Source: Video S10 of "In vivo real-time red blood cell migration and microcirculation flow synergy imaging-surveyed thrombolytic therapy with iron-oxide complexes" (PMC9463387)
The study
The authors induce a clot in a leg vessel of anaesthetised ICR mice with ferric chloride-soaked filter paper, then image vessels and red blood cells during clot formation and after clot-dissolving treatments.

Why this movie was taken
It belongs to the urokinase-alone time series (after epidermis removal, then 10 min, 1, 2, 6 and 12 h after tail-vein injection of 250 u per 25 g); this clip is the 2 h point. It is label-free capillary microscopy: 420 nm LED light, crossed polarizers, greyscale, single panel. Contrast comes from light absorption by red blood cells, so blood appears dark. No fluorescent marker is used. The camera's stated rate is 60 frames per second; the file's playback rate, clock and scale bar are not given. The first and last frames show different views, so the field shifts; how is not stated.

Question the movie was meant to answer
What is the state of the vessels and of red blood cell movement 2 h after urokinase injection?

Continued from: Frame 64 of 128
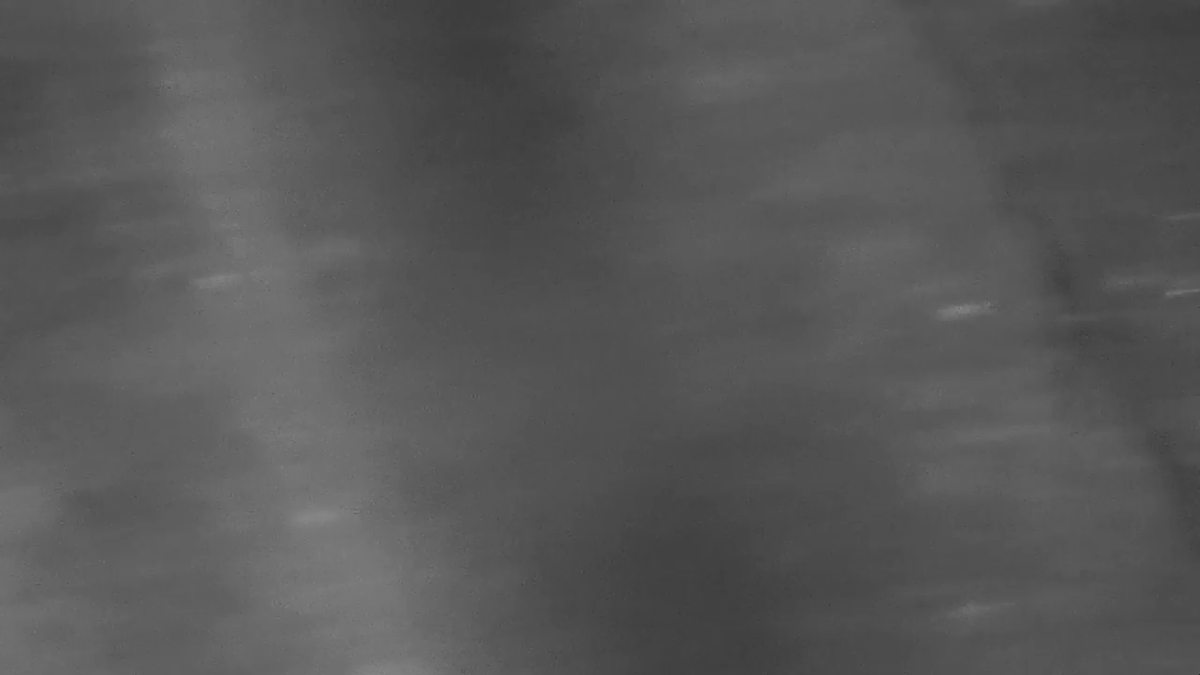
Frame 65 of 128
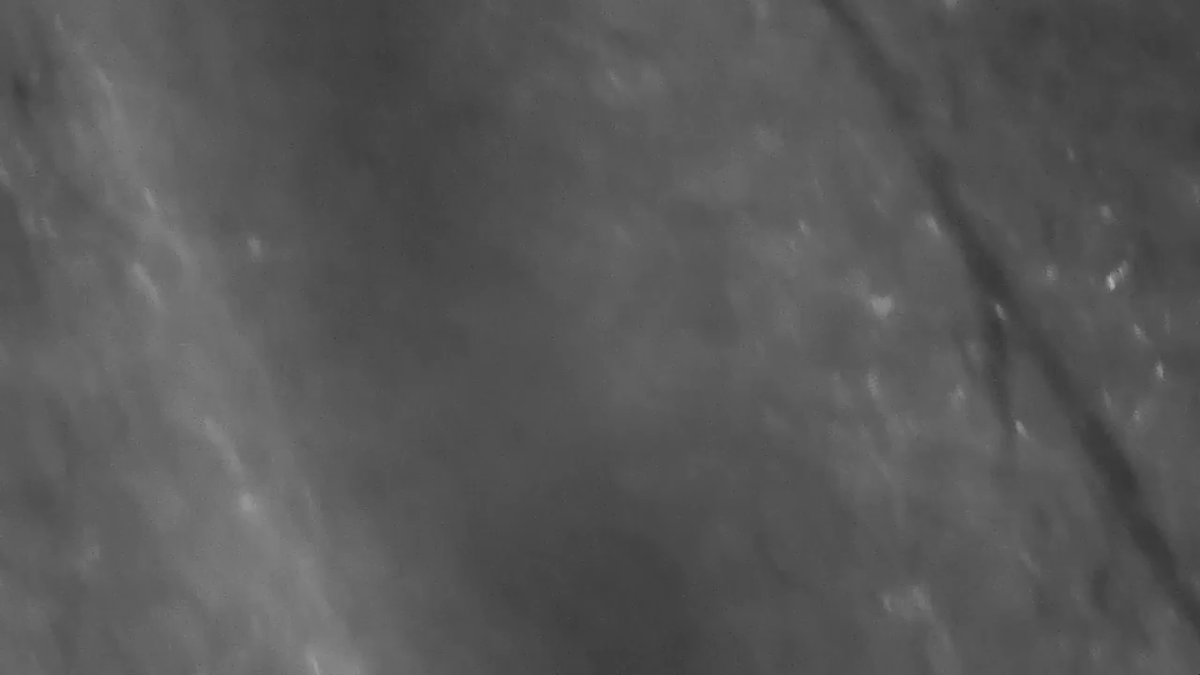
The narrow limb holds an unbroken red-cell column through the junction. As the tissue's sideways shift slows enough for the smear to drop, the dark lumen can be followed on both sides, only slightly thinner just past the fork. The faint portion I described there in the last note was therefore mostly motion smear, not a cell-poor gap.

My doubt about the fork also now looks wrong: a thin branch leaves the limb at a sharp angle and runs a short way before fading. It probably joins a capillary or small venule to the limb. Its fading end could mean a dive in depth, few red cells or a blockage.

The bright strands beside the deep band sharpen into fibres running along it, supporting collagen in a sheath or fascia. Limb, strands and bright spots shifted together, so none of this shows flow. A continuous column argues against a cell-free break here, but not against packed or clotted cells.

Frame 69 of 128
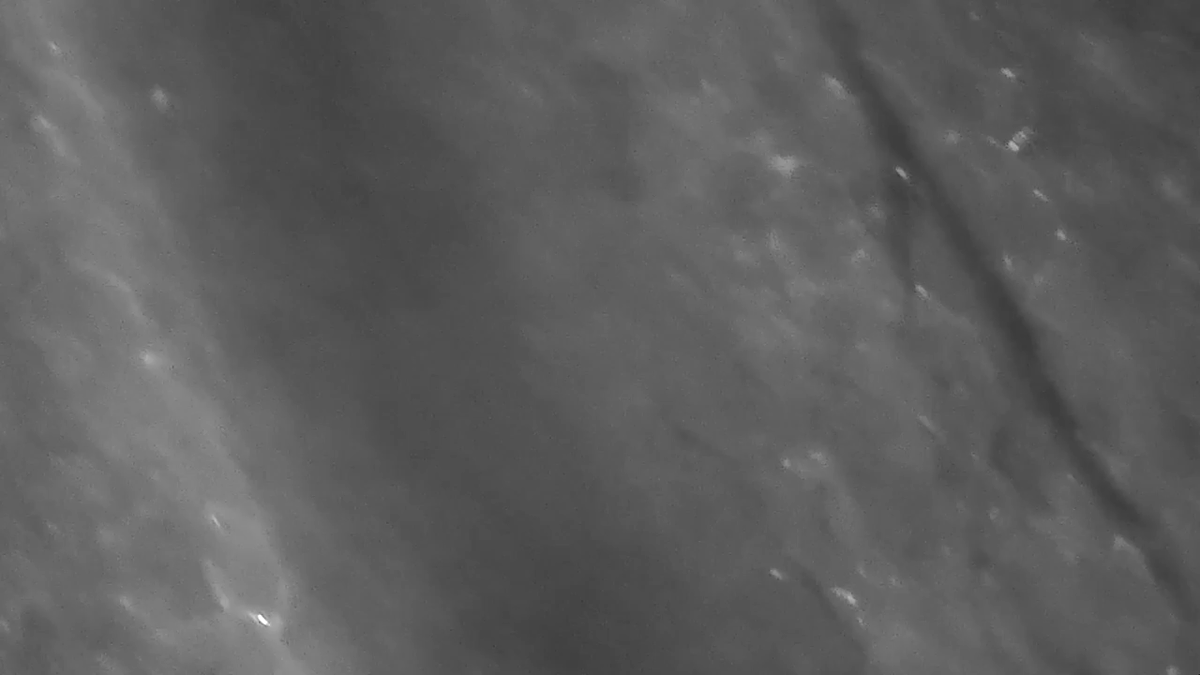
The narrow limb stays filled with red cells, and its flow state remains unresolved. Its darkest stretch beyond the junction keeps its place relative to the branch and nearby bright spots, so it is not a drifting cell cluster. A thicker part of the lumen or a held pack of cells would fit, but fast, evenly packed cells elsewhere in the lumen could still go unseen.

The thin branch keeps its sharp angle and fading end as smear comes and goes, which strengthens the case for a real side vessel. Its fading end does not extend, so there is no sign of refilling. A little more of the limb enters view beyond the darkest stretch, still dark but softer, probably from depth or overlying tissue.

Limb, branch and collagen-like fibres move together in uneven steps, as expected for tissue or stage displacement. Beside the deep band, a rounded, bright-rimmed outline comes into view, probably another fat cell. The band itself neither drains nor widens.

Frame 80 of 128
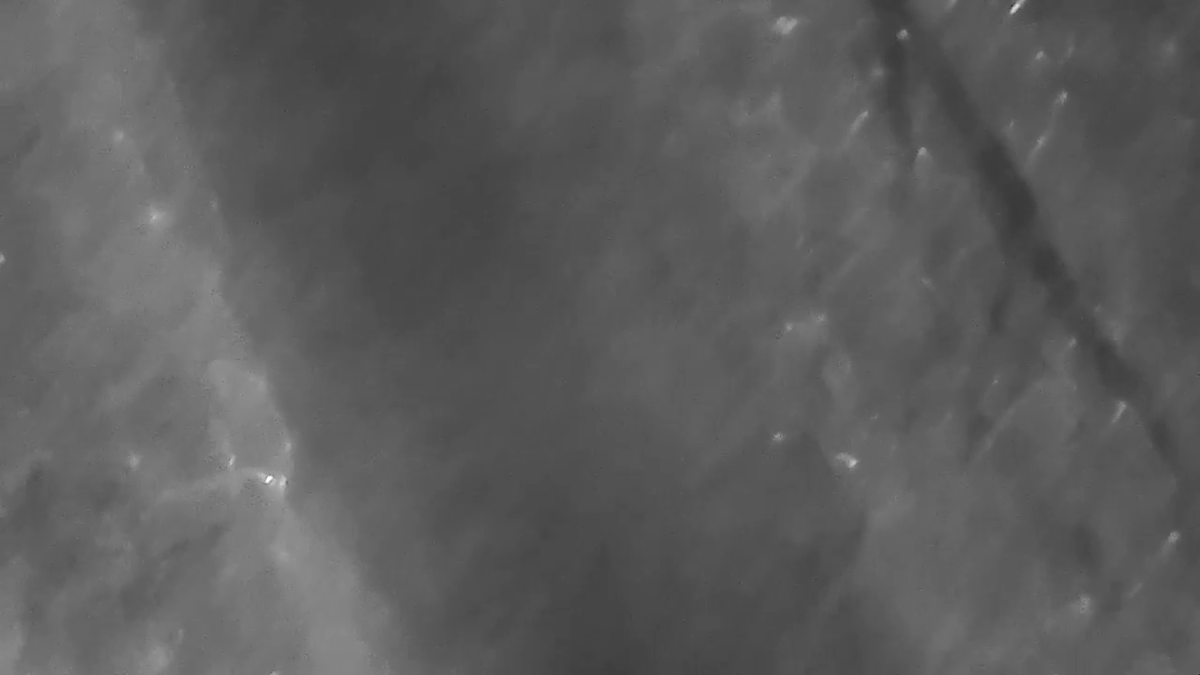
The narrow limb stays filled with red cells, and urokinase's effect on flow remains untested. The tissue shifts, appears to pause and then moves along a new oblique course, but the pause is one image repeated and cannot show whether cells were moving. The darkest stretch keeps its place beside the branch. Just beyond it the lumen looks patchy as the motion turns across the limb. Motion along the limb would average such differences away, whereas motion across it preserves them, so the patches probably mark real unevenness along the vessel: uneven red-cell packing, calibre, depth or tissue above it. Their appearance with the change of direction is not evidence of clot breakup or cell movement.

The thin branch looks darker when blur falls, yet its fading end stays by the same bright spot, so this is not refilling. A short, thin dark line near the darkest stretch may be a second small branch or capillary; its connection is not resolved. Rounded, pale-rimmed outlines near the first branch are probably fat cells.

The outline beside the deep band now merges into pale tissue and a strand, making my fat-cell reading less secure; a connective-tissue pocket would also fit. The band's clearer edge supports a bounded structure, but not vessel over muscle.

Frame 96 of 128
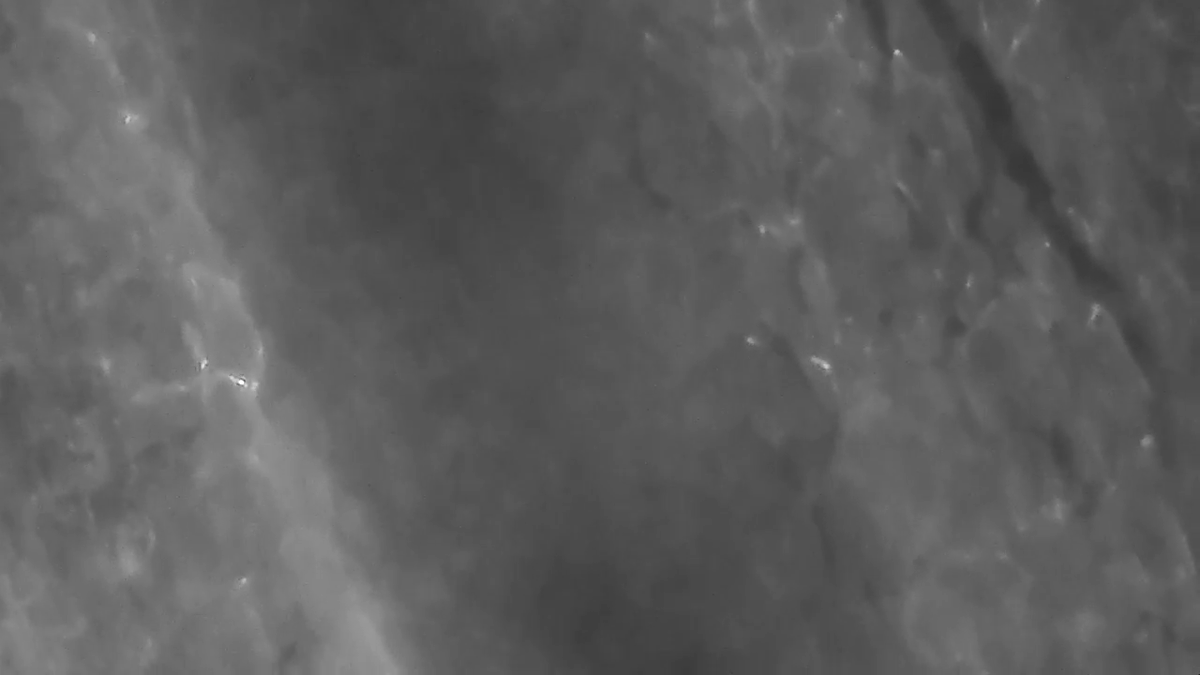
The narrow limb still holds a continuous red-cell column, and its flow remains unresolved. With less smear, the stretch beyond the branch keeps its unevenness: darker patches alternate with slightly lighter ones and stay at the same places beside the bright spots throughout the interval. The pattern is therefore neither blur nor a train of cells passing by. Packed red cells held in place would fit, as would fixed differences in calibre, depth or overlying tissue above a stream too fast to resolve. Farther on, the lumen thins and fades; a dive in depth, fewer red cells or a partial blockage could each do this.

After a quick shift the tissue appears to stop, which is partly a repeated image, and then drifts along a new course. The short dark line beside the darkest stretch resolves into a wavy segment, probably a capillary, and other short dark segments lie between rounded, pale-rimmed fat cells. Some capillaries therefore probably contain red cells, but their sharpening is not refilling. Their gaps and any link to the limb could reflect depth or empty lumen, and no cell passage is seen.

The outline beside the deep band again shows a nearly closed, bright rim crossed by a collagen-like strand, making a fat cell more plausible. The band itself is unchanged.

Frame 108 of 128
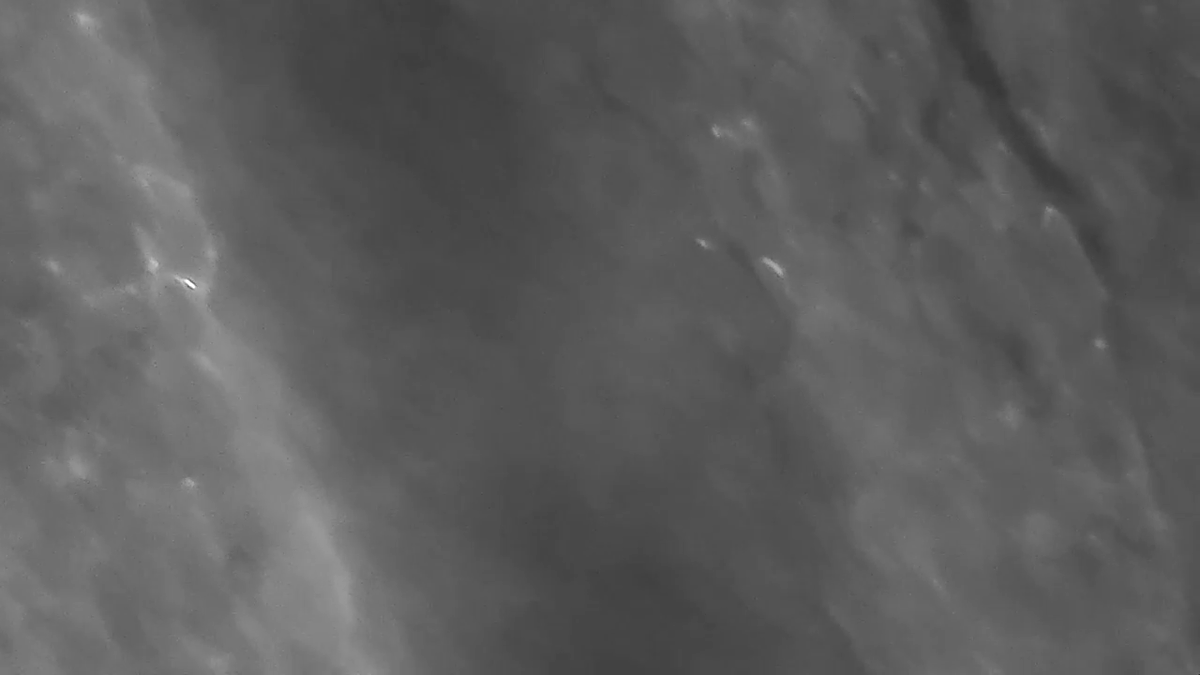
The narrow limb stays filled with red cells, and flow is still unproven 2 h after urokinase. The tissue creeps, seems to halt, then reverses sideways and accelerates obliquely. The halt is essentially one image repeated, so the lack of a travelling plasma gap or cell cluster there is no evidence of stasis. Where the image does renew, the darker and lighter patches of the column again keep their places beside the tissue, which fits held cells but also fixed differences in depth, calibre or overlying tissue above a fast stream.

The displacement brings more of the limb's thinned far portion into view. It turns slightly beside a bright spot, narrows, and seems to continue as a faint dark line along a pale strand. This makes an abrupt blocked end less likely there, but a dive in depth, few red cells or partial blockage all remain possible.

Across the deep band, a short oblique dark line, probably a capillary, sharpens before the tissue moves off and fades as it moves. Red cells may fill it, but neither change shows refilling or loss of perfusion.

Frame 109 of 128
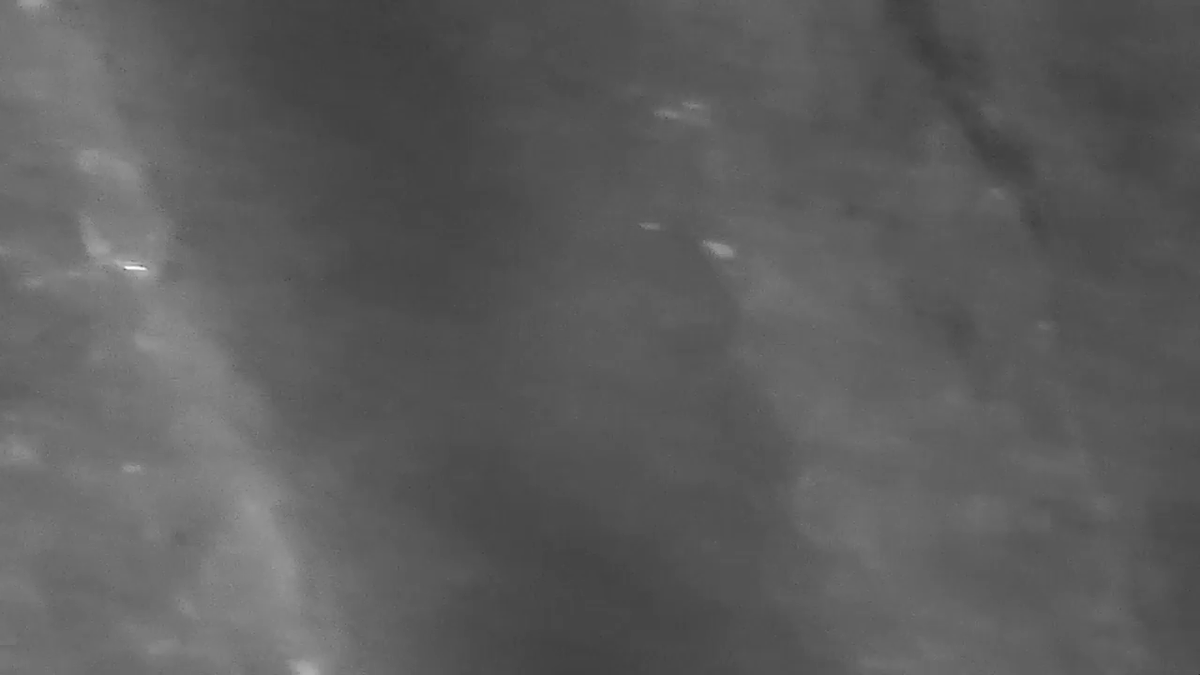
The vessel bed shows no identifiable change in red-cell filling or flow over this single-frame step; the tissue or stage is simply still moving fast. The narrow limb, the bright spots beside the deep band and the fat-cell-like rim across from it all shift by nearly the same amount in the same direction, so none of this is blood transport.

The limb keeps its red-cell column but looks patchier and ragged-edged, while its thinned far portion and the faint line beyond nearly vanish. Bright spots are drawn into short streaks at the same moment, so smear across the lumen explains the ragged edges and the lost thin line better than clot breakup or cells draining away within one frame. Some of the patchiness may be real, because fixed darker and lighter stretches were already present along this limb when the tissue slowed.

The probable capillary across the deep band also fades, which says nothing about its perfusion. Whether urokinase restored flow cannot be judged here.

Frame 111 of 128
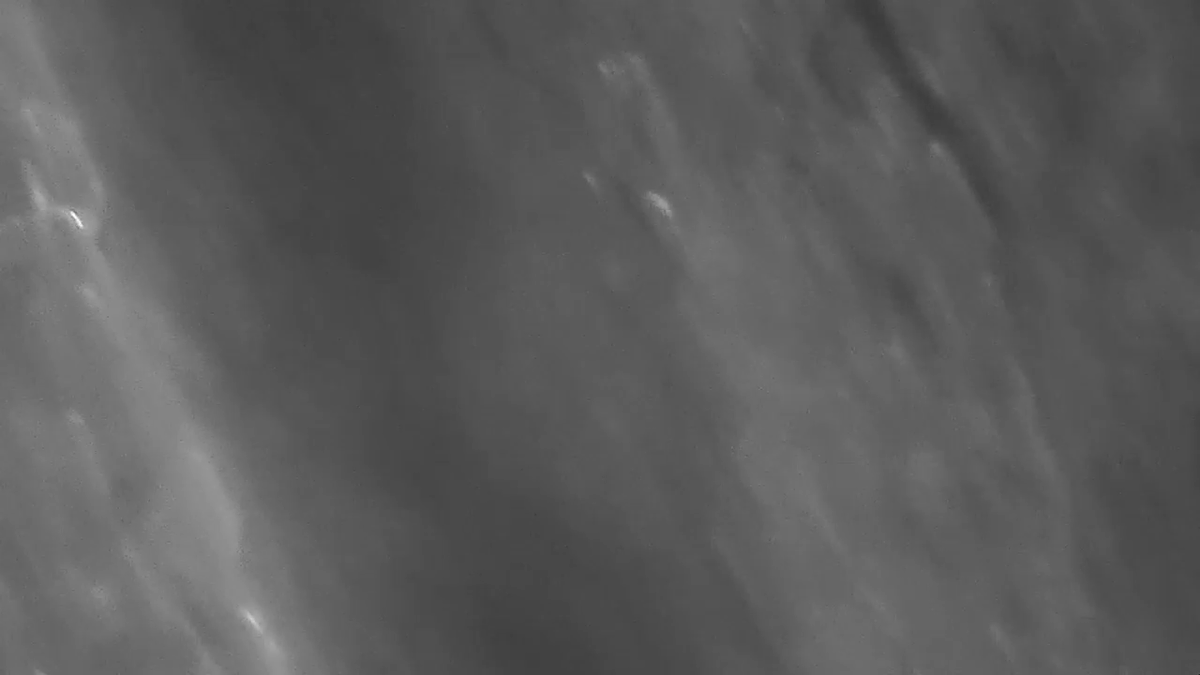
The narrow limb keeps its red-cell column, but its flow still cannot be judged. The tissue or stage turns its course: it slides mainly sideways in the first step, then obliquely, nearly in line with the limb. The limb, the bright spots and the fat-cell-like rim shift together by similar amounts, so this is not blood transport.

As the smear swings from across the lumen to along it, the limb's ragged edges become smooth and its patches blend. Lengthwise smear averages dark and light stretches together and would also bridge short plasma gaps or clumps of cells, so this evenness shows neither clearance nor renewed flow.

The faint far portion beside the pale strand becomes easier to follow, which is not refilling. A dark curved line beside the limb is probably a capillary around a fat cell, though its link to the limb is unresolved. The many parallel streaks are partly smear, so they do not show newly aligned collagen, and the deep band's clearer margin reveals no drainage.

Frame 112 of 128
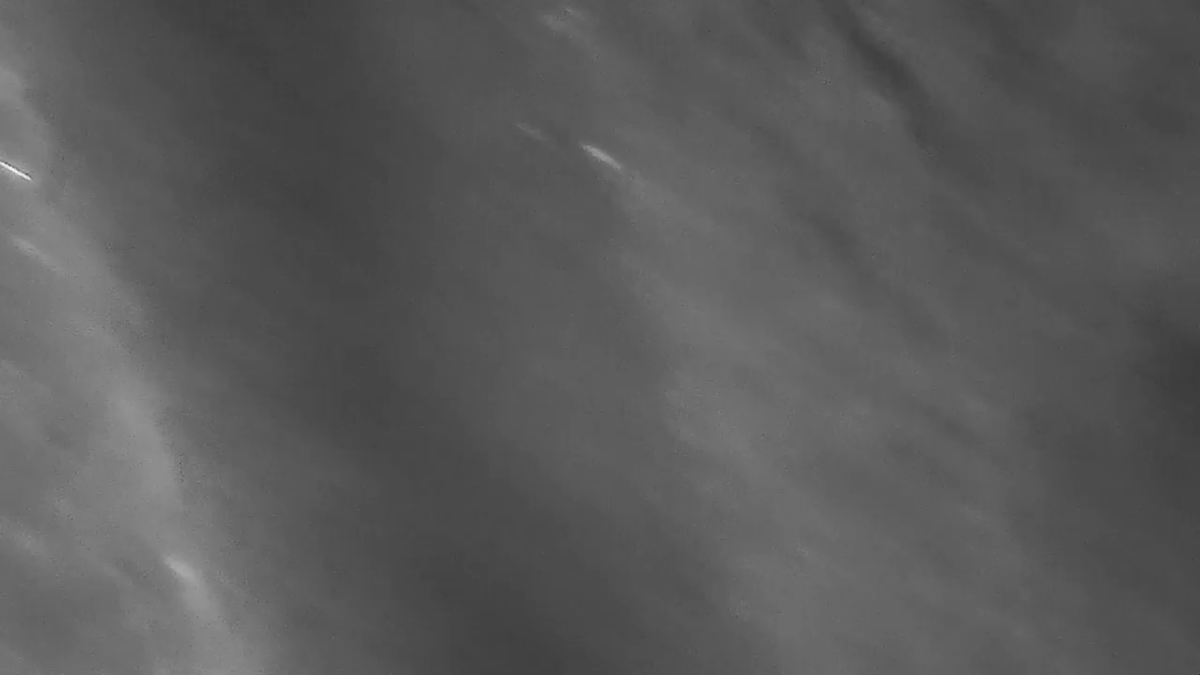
The vessel bed shows no identifiable change in filling or flow over this single-frame step, because the whole tissue is still being displaced quickly. The bright spots on both sides of the deep band, the narrow limb and the short dark segment beside it shift obliquely together by similar amounts, so this is not blood transport.

The narrow limb still holds dark red cells where it remains in view, but its thinned far portion beside the pale strand fades out. Smear now cuts across the lumen at an angle and draws bright spots into streaks, which explains the loss better than drainage or blockage within one frame. The fine parallel streaks swing to the new smear direction too, confirming that many were not collagen fibres.

A diffuse dark area enters beyond the limb's far end. It could be a deeper blood-filled vessel, muscle or shading; without walls, its identity and patency are open. Urokinase's effect on flow remains untested here.

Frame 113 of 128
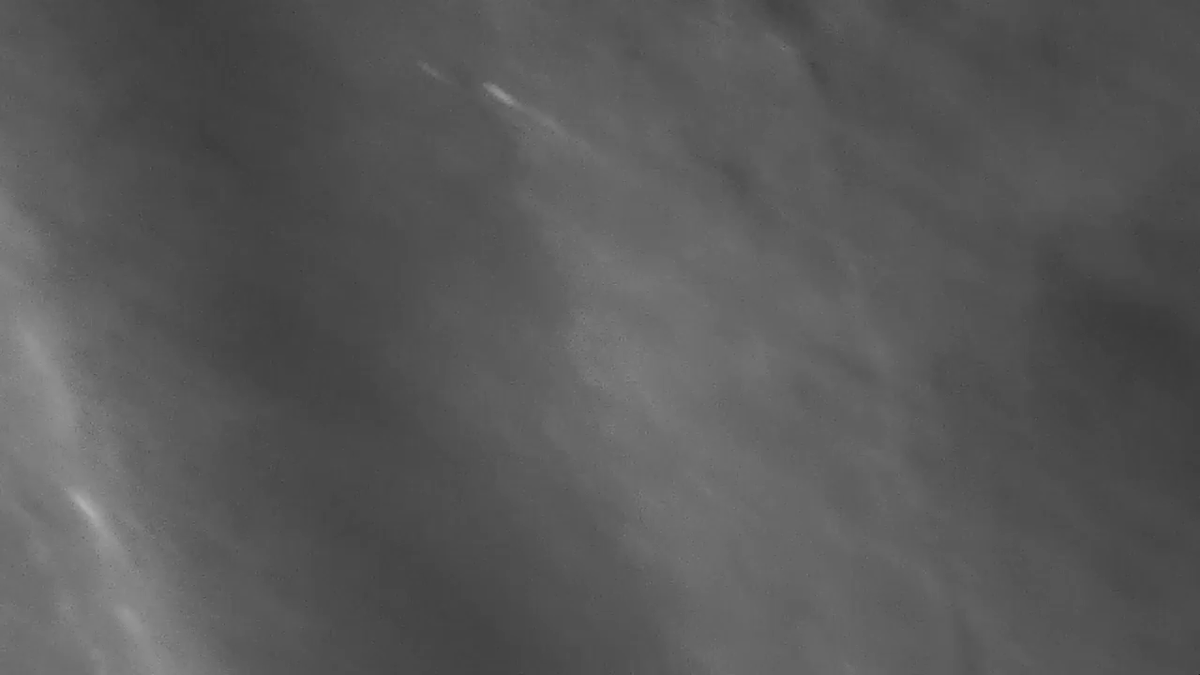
The vessel bed shows no identifiable change in red-cell filling or flow over this single-frame step. The bright spots on both sides of the deep band, the remaining narrow limb and the short dark segment beside it all shift obliquely by nearly the same amount, so this is still tissue or stage displacement.

Most of the narrow limb's dark column leaves view with that shift, so its loss is not clearance by urokinase. The thinned far portion is still too faint to separate few red cells from depth or smear.

The diffuse dark area beyond it travels with the tissue as more of it enters. This argues against my suggestion of fixed shading and favours a deeper absorbing structure, such as a blood-filled vessel or muscle. Without sharp walls or visible cells, its patency is unknown.

Smear narrows around the bright spot at the deep band's margin, which now lies along a strand, consistent with collagen in a sheath.

